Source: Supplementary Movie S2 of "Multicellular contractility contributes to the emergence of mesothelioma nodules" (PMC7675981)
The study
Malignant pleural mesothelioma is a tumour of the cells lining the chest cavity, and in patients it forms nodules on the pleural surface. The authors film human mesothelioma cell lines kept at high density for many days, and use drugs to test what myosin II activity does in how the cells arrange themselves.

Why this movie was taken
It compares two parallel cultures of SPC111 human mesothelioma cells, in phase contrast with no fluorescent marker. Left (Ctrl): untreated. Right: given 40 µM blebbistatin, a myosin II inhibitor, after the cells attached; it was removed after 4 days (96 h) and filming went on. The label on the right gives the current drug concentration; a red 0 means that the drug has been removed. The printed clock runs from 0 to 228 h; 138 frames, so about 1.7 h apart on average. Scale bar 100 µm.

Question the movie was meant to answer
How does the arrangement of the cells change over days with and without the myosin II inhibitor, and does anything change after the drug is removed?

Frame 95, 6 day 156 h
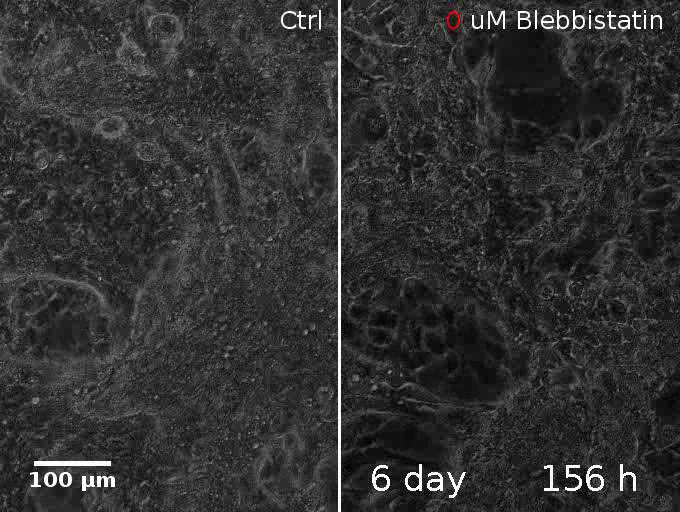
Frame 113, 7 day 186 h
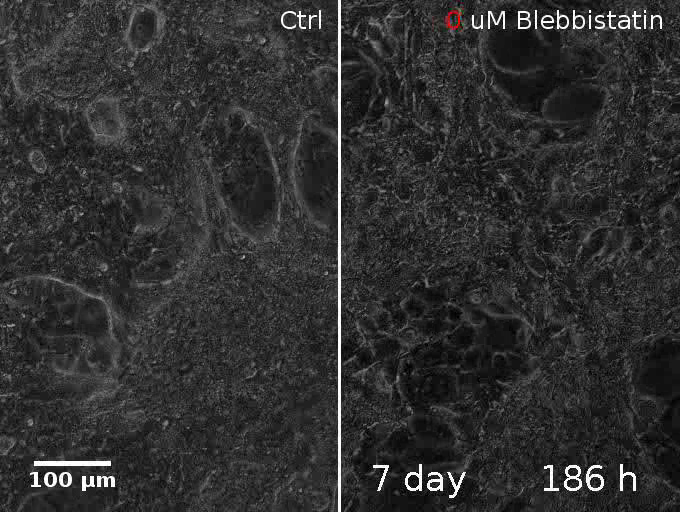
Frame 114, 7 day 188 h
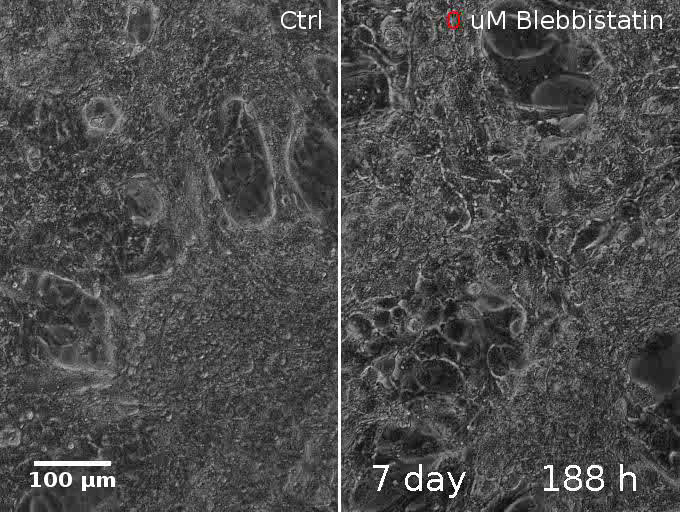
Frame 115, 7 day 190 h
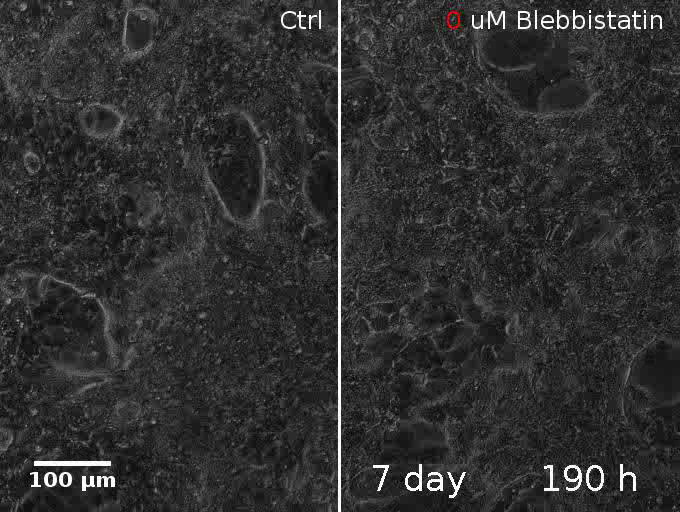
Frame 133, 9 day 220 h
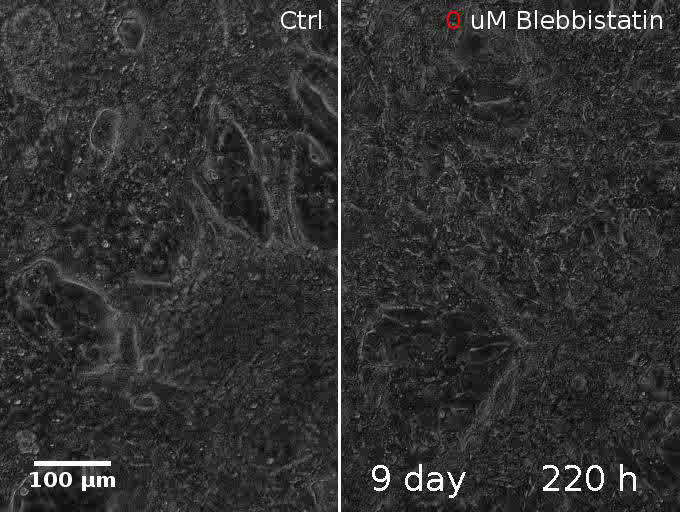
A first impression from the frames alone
Smooth, convex foam-like compartments inside basins, seen only after washout. Frames: from about 166 h a smooth oval with a taut border and featureless interior persists in the upper clearing. The lower clearing divides into many rounded to polygonal closed pockets around 175-188 h, and a smooth oval-edged compartment lies in the side basin at about 195 h. The control floor has a polygonal network but less obvious smooth ovals. Inference: they may be very flat giant (possibly multinucleated) cells, bare substrate ringed by arched cells, or fluid-filled blisters. Long myosin inhibition blocks cytokinesis in many cell types, so large multinucleated cells from the drug period are a specific possibility.

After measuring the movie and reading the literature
Smooth ovals on the floor between tumour nodules
In one culture filmed after a contraction-blocking drug was washed out, four smooth rounded outlines roughly 60-90 micrometres across are visible in the clearings between tumour-cell clumps, but similar outlines occur before washout, and the movie cannot show whether they are large cells, groups of cells, openings or fluid pockets.

The test that would name these objects, nuclei and membranes in depth, cannot be run: the movie is phase contrast, and 0 of 4 ovals shows a nucleus. What follows concerns one treated field in one blebbistatin movie.

Between the contracting clumps of mesothelioma cells there are four smooth rounded outlines in three clearings. The main upper one can be followed from about frame 99 to frame 121, with a second beside it; a lower one and a side one are also visible. The lower clearing later carries a mesh of pockets. The usable traces give about 2600-4900 um2, several times the area of a nominal 25 um cell, but only 2 of 8 automatic traces of the main oval were good. The bright frame 114 does not create it.

Three parts of the first description fail or weaken. Smooth compartments are present in the same clearing while the drug is on, and one appears during ROCK inhibition in Movie S4, so they are not confined to washout; yet the drug-period median is not large. The featureless interior is mostly compression: 3 of 4 interiors tested are as blank as a day-1 open patch. The outlines are not reliably larger than control: a threefold excess at one segmentation setting dissolves over six, and the lower mesh falls in the control range.

My preferred reading, about 45%, is large flat floor cells or small patches of them, exposed as the layer above retracts. Nucleus-like bodies in comparable S1 compartments, judged by eye, favour it. An opening with a taut rim is close behind at 35%: the main oval narrows to a slit by frame 121, and control basins are smooth ovals too. Rim brightness pointed to an opening in 1 of 4 compartments but in neither reference patch, so it decides nothing. Blisters are untested. Multinucleated giants are plausible in principle, since blebbistatin yields binucleate fibroblasts, but nothing here shows them.

The source reports nodules returning after washout. Its blebbistatin figure, Supplementary Fig S5, shows basins with a cell mesh rather than clear smooth ovals, and I found no description of ovals in the passages read. The nearest opened work is contractility-driven holes in smooth muscle sheets. What is left as new is a description of four outlines of unknown nature; no drug effect is shown. Nuclear and membrane stains with z-sections at about 95 h and 170 h, with control, would decide.

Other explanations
Opening in a cell layer, or floor lacking cells, with a taut rim: about 35%. For: convex rim; narrowing to a slit by f120-121; control basins are smooth convex ovals too; inside slightly brighter than the gap outside in 4 of 6 frames of the main oval (f110, f112, f113, f118). Against: that polarity appears in 1 of 4 compartments profiled (not the second oval, the top compartment or the side oval), and in 0 of 2 early open patches used as reference (f8, f20), so the polarity test does not identify a hole.
Giant multinucleated cells from blocked cytokinesis (the reader's specific idea, a subset of the best explanation): about 10%. For: binucleate cells after blebbistatin were scored in PMC554097. Against: nuclei in 0 of 4 ovals; size excess not robust; a smooth compartment also under ROCK inhibition, though that may also affect cytokinesis; PMC554097 reports G1 arrest in fibroblasts after such treatment, which does not favour repeated rounds.
Fluid blister or dome: about 10%. No lid, height or collapse is measurable.
Something else, including display artefact: about 10%; a pure artefact for the outlines is under 5%, since the main one persists about 20 frames and through f114. The smooth texture is substantially compression.

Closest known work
Nearest, opened: PMC10008632, contractility opens holes in smooth muscle sheets, cells retract into clusters, blebbistatin slows it. Same: openings in a contractile sheet. Different: cell type, no nested ovals, drug not followed by this washout. PMC554097 (opened): binucleate human fibroblasts after blebbistatin, nuclei stained; same drug and possible mechanism, different cells and schedule. PMC7675981 (opened): source, nodules and basins return after washout; ovals not described. PMC6412785 (search abstract only): Y-27632 used in obtaining multinucleated Xenopus cells. PMC4891019 (search abstract only): chrysotile causes cytokinesis regression and multinucleation. Left as new: only the description of 4 nested ovals in one washed-out field, of unknown nature.

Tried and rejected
Ridge tracing: 2 of 8 main-oval traces usable. Rim polarity to separate cell from hole: 1 of 4 compartments, 0 of 2 reference patches. Interior texture as evidence of emptiness: compression removes it. Watershed size: threefold excess at one setting, overlapping ranges over six settings. A first sensitivity run returned no output. Movie S5 not opened (Matrigel bead experiment, no inhibitor washout).

